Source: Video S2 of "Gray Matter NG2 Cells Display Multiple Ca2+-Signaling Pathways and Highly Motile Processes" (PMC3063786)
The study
The authors examine calcium signalling, synaptic input and process structure of NG2 cells, a fourth type of glia, in acute brain slices from young transgenic mice (postnatal days 7-15). NG2 cells are recognised by EYFP knocked into the NG2 gene.

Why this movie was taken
It belongs to time-lapse recordings of NG2 cell processes in situ. One NG2/EYFP cell in an acute hippocampal slice was filled with the red dye Alexa-594 through a patch pipette, and the dye was left to spread for over 30 min. The signal is this dye, shown dark red to yellow-white with increasing brightness; it fills the cell's thin processes and their swellings (varicosities). No drug or stimulus is mentioned. Single panel, two-photon imaging at 35°C; each frame is a maximum projection of 20 planes. The field is about 16 × 14 µm, 5 µm deep (roughly 0.1 µm per pixel). The caption gives one stack every 34 s and 330 s in total, but the file has 15 frames, so exact timing is unsure.

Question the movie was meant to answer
Do the processes of an NG2 cell in living tissue change in shape, length or position over minutes, or do they stay stable?

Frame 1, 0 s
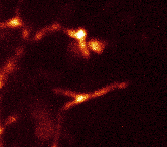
The NG2 cell, a glial cell of the oligodendrocyte lineage, is spreading fine, branched processes through hippocampal neuropil, and only a small outer part of that arbor is in view, with no soma visible. In other work, NG2 cells receive real synapses from neurons, and their processes carry transmitter receptors and can show calcium signals, with thin branches acting as local signalling units (PMC5052029). Thin segments alternate with varicosities, swellings that may act as small semi-isolated compartments. Actin and microtubules could remodel such processes within minutes, as they do in growth cones and microglia, so the recording asks whether these do the same or hold still, as a lasting synaptic contact might require.

Alexa-594 fills the cytoplasm, so brightness mainly follows local volume and says nothing about calcium. The dye has reached the fine branches, which suggests a connected, intact cell. The upper process is beaded: faint links join bright swellings about 1 µm across, ending in a cluster with a short side arm and a neighbouring rounded swelling. Below it, a slender process forks at a bright varicosity and sends one arm about 4–5 µm into unlabelled tissue, while a faint stalk runs from its base to the field edge and probably ties it to the rest of the cell. The arm's end may be a true tip or may leave the 5 µm volume; gaps elsewhere probably mark very thin necks. One frame cannot show motility, so this is the baseline.

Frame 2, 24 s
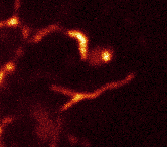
The NG2 cell is remodelling its outermost processes within one stack interval, while the more proximal beaded segments nearly hold their positions. The forked process's long arm now reaches about 1 µm farther and bends at its end, and the rounded swelling near the upper cluster lies over 1 µm from its former place, smaller and sharper, with a faint haze beside it. Neighbouring segments shifted only a few tenths of a micrometre, mostly the other way, so slice drift alone cannot explain this.

Around 2–3 µm/min is within the range of actin-driven filopodia in other cells, so actin assembly probably drives the extension, though a tip tilting into the imaged volume would look similar. Varicosities are changing too: the upper cluster's brightest swelling has merged into an evenly thick, curved arm, and the fork's varicosity has dimmed. Cytoplasm has probably redistributed along these branches, suggesting that some swellings are transient shapes rather than fixed compartments. Two time points cannot yet separate sustained growth from back-and-forth movement.

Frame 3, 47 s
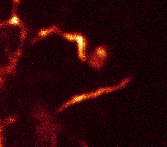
The NG2 cell now seems to withdraw a side branch as well as extend one, so its outer arbor is probably exploring back and forth rather than simply growing. The forked process has lost its upper arm, about 2.4 µm long, leaving a nearly straight, brighter strand. Retraction would return cytoplasm to the shaft, which fits that brightening, but the arm could also have swung onto its neighbour or left the imaged depth. The long arm straightens and its tip falls back a few tenths of a micrometre, so its earlier advance was not sustained.

The curved arm keeps its place but bends more sharply, perhaps held at some points and pulled at others. The rounded swelling shifts back toward it by about 0.7 µm and dims as the haze beside it strengthens. Beads also change: one appears along the upper process while another, near the field edge, flattens into a smoother strand. That weakens my earlier view that the more proximal segments are steady.

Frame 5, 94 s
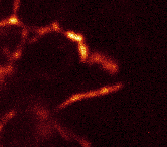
The NG2 cell is now clearly pulling back its long, slender arm while reshaping a neighbouring branch outward, so separate branches seem to be controlled locally. The arm's tip withdraws in two similar steps, about 1 µm in total, while its inner end stays nearly in place. As it shortens, a bead brightens just behind the tip, as if the retreating cytoplasm were gathering there. Local actin disassembly or myosin pulling could do this, though a tip tilting out of the volume remains possible.

Beside the curved arm, the swelling and its haze first merge into one rounded lobe, then stretch into a blunt strand nearly 3 µm long, probably the arm's own continuation. I treated the swelling as a separate object; it now looks more like part of a bending process. The arm itself pinches at its bend into two varicosities, so compartment-like swellings can form within about one frame. The branch point probably nearer the cell hardly moves, arguing against whole-slice drift.

A lower strand, only hinted at before, sharpens in the first half just as the faint stalk under the long arm's base fades. Both may be tilting through the imaged depth, or the stalk may be thinning below what the dye can show.

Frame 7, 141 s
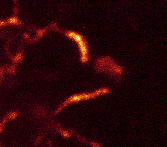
The NG2 cell keeps withdrawing its long, slender arm. The tip retreats another 1.2 µm or so, more in the second half, while the bright bend near the base barely moves, so the shortening is mostly at the distal end. The bead behind the tip smooths out and the arm ends thicker and blunter, which fits cytoplasm being pushed back along it, perhaps by actin disassembly or contraction.

The neighbouring curved arm first narrows and dims distally, then refills into a smooth, even curve. Its two varicosities were thus gone within two or three frames, which strengthens the case that some swellings are temporary volume shifts. The strand beyond reaches almost 1 µm farther and meets the arm's end, supporting continuity, but then gathers into a broad, faint lobe across a dark gap. Retraction with a very thin neck could explain this; its blur also suggests a process near the edge of the imaged depth.

Near the cell, a bright, straight link joins the branch point to the beaded process in the first half, then fades to a trace. The branch point itself keeps its place but dims afterwards. A pulse of cytoplasm through a thin neck would fit, as would a strand briefly entering the imaged depth. The lower strand gains a bead.

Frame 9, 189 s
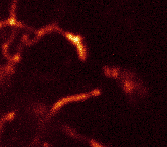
The NG2 cell stops withdrawing its long arm's tip after one more step: it drops back about 0.8 µm in the first half, then holds. The arm's thin base meanwhile fills out and its brightest stretch shifts inward, so the visible length hardly changes. Cytoplasm may be returning toward the shaft, but the whole arm may also be sliding inward, or its base rising into the imaged depth. Once stalled, the tip rounds into a small bead behind a narrower neck, perhaps where adhesion or remaining actin resists further retraction.

Beyond the curved arm, the faint lobe unfolds into a beaded strand whose far edge advances 2–3 µm. Its near end also moves away, roughly doubling the gap to the arm, so my case for continuity is weaker: this may be a separate process moving through the edge of the imaged depth. The curved arm itself only kinks more sharply and brightens at the bend.

Nearer the cell, the link between the steady branch point and the beaded process persists only faintly, much weaker than its brief bright phase, supporting the idea that some gaps are thin necks. Below the branch point, a hooked strand extends until its faint end approaches it, another branch changing shape close to the junction. The lower strand's bead has already dispersed, another short-lived swelling.

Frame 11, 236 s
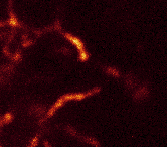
The NG2 cell holds its long arm's tip where it stalled, but cytoplasm probably keeps moving within the arm. The tip bead disperses into a thin taper, while the base fills out and seems joined again by a faint link to a brightening strand at the field edge. A faint stalk ran that way at the start, about 2 µm to one side, so this is probably a returning connection rather than a new one. The bead was not a lasting anchor, weakening my adhesion idea.

The curved arm probably tries a side branch: a lobe about 1 µm long appears on its inner side in the first half as the end swings outward, then fades to haze as the end swings back and rounds into a bead behind a neck. Local, short-lived actin assembly would fit, though the lobe could be dipping through the imaged depth. The separate strand beyond blurs and only partly returns, which favours such depth movement.

The upper process thins and dims in its middle and its beads rearrange. The branch point nearer the cell dips by about 0.4 µm in the first half and returns, so junctions seem more lasting than swellings without being fixed. Because the upper branches dim while those near the lower edge brighten, slow tilting of the tissue in depth may add to these changes.

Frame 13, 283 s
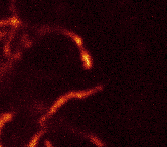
The NG2 cell is now advancing the end of its curved arm while the long arm stays stalled, further evidence that branches move independently. The end pushes out almost 1 µm, mostly in the first half, and its round bead lengthens into a club nearly 2 µm long. The bend behind it shrinks to a small bead and the neck thins, so cytoplasm probably moved forward from the shaft, perhaps along with actin assembly at the tip. The last haze of the earlier side lobe has gone.

The separate strand beyond fades almost completely in the first half and does not return. It dims without visibly shortening, which favours leaving the imaged depth, though withdrawal into the swelling arm's end remains possible.

The long arm changes length by no more than a few tenths of a micrometre, and its link to the strand at the field edge fills in, supporting true continuity there. The proximal branch point dims and partly recovers almost in place. Below it, the path to the hooked strand becomes continuous and a second strand brightens at the field edge, so the junction lasts while its apparent links change.

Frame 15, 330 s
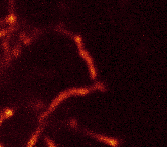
The NG2 cell abruptly sends a thin extension from its curved arm, then partly takes it back. In the first half the end reaches about 4 µm farther, meeting or crossing the stalled long arm's tip. The club behind it thins and dims, so stored cytoplasm was probably drawn into the extension as actin pushed its tip, though a process tilting into the imaged depth could contribute.

In the second half the farthest part disappears, while the arm refills to a blunter end about 1 µm ahead of its start. A faint stub stays at the crossing, separated from that end by a dim gap. If the stub is the extension's remnant, the withdrawal is a little over 1 µm; if it is the long arm's own bent tip, nearer 2.5 µm. In other work NG2 cell filopodia retract after touching neighbouring NG2 cells (PMC9151716); similar repulsion between sister branches is possible here, but a projection cannot prove contact.

The proximal junction shifts only about 0.4 µm, yet its sideward link fades while the strand just below, already present, strengthens and joins it, so I overstated how fixed its connections are. Over these minutes, the cell keeps a rough scaffold while its fine branches and varicosities remodel continually.

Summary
The NG2 cell keeps a rough scaffold of branches in the neuropil while continually remodelling its finer processes. By 47 s it has lost an upper side arm. Its long slender arm advances about 1 µm by 24 s, then its tip retreats about 3.5 µm, mostly between 47 and 165 s, before stalling. The arm's visible length falls only about 2 µm, because its base also fills in. Meanwhile the curved arm bends, pinches into varicosities and smooths again. It makes a brief side lobe around 212 s, lengthens from about 259 s, then sends out a thin extension near 306 s that is partly withdrawn by 330 s. Varicosities form and disperse within a few frames, so the cytoplasm probably shifts along the branches as they change shape. The junction probably nearer the cell stays within about 0.7 µm, though its links vary, one flaring brightly only at 118 s. Actin turnover probably drives the motion, but the dye reports only volume. From about 190 s the upper branches mostly fade while those near the lower edge brighten, so some depth tilt is likely. Several faint strands, including the one beyond the curved arm, may simply have crossed the imaged depth.

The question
The processes of this NG2 cell change shape, length and position within minutes; they are not stable. The movie answers this clearly for this cell and field. The long arm's tip lies clearly farther back at 141 and 236 s than at 47 s, the curved arm straightens and reaches farther between 236 and 330 s, and the fork at 0 s is gone by 47 s. The near-fixed junction argues against whole-slice sideways drift. A second recording from the same study also shows a process shortening over its first frames while its shaft stays in place. Individual events are less certain, because a depth projection can mimic growth or loss, and rates depend on the uncertain timing. Such patched, laser-exposed cells cannot show how common this motility is, or whether synaptic contacts move too.

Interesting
1. Some varicosities are transient while a junction persists. Swellings may then be poor candidates for lasting signalling compartments. I am fairly sure they are short-lived, unsure about function. Imaging calcium together with a volume dye would show whether signals follow swellings, and labelling receptors or presynaptic terminals would show whether any swelling is held at a synapse.

2. Neighbouring branches behave independently: the long arm shortens or stalls while the curved arm reshapes and later lengthens. This suggests local cytoskeletal control, with moderate confidence. Imaging labelled actin and microtubules, then blocking actin assembly or myosin, would test it. EYFP imaging of unpatched cells would check for effects of dye filling.

3. The curved arm's extension met or crossed the long arm's tip near 306 s, then partly withdrew. Contact-triggered retraction is known between separate NG2 cells (PMC9151716), so this could be self-avoidance between sister branches, but one event makes it a guess, and the stub left at the crossing could belong to either arm. Finer depth resolution and many encounters, compared with withdrawals away from other branches, would test it.

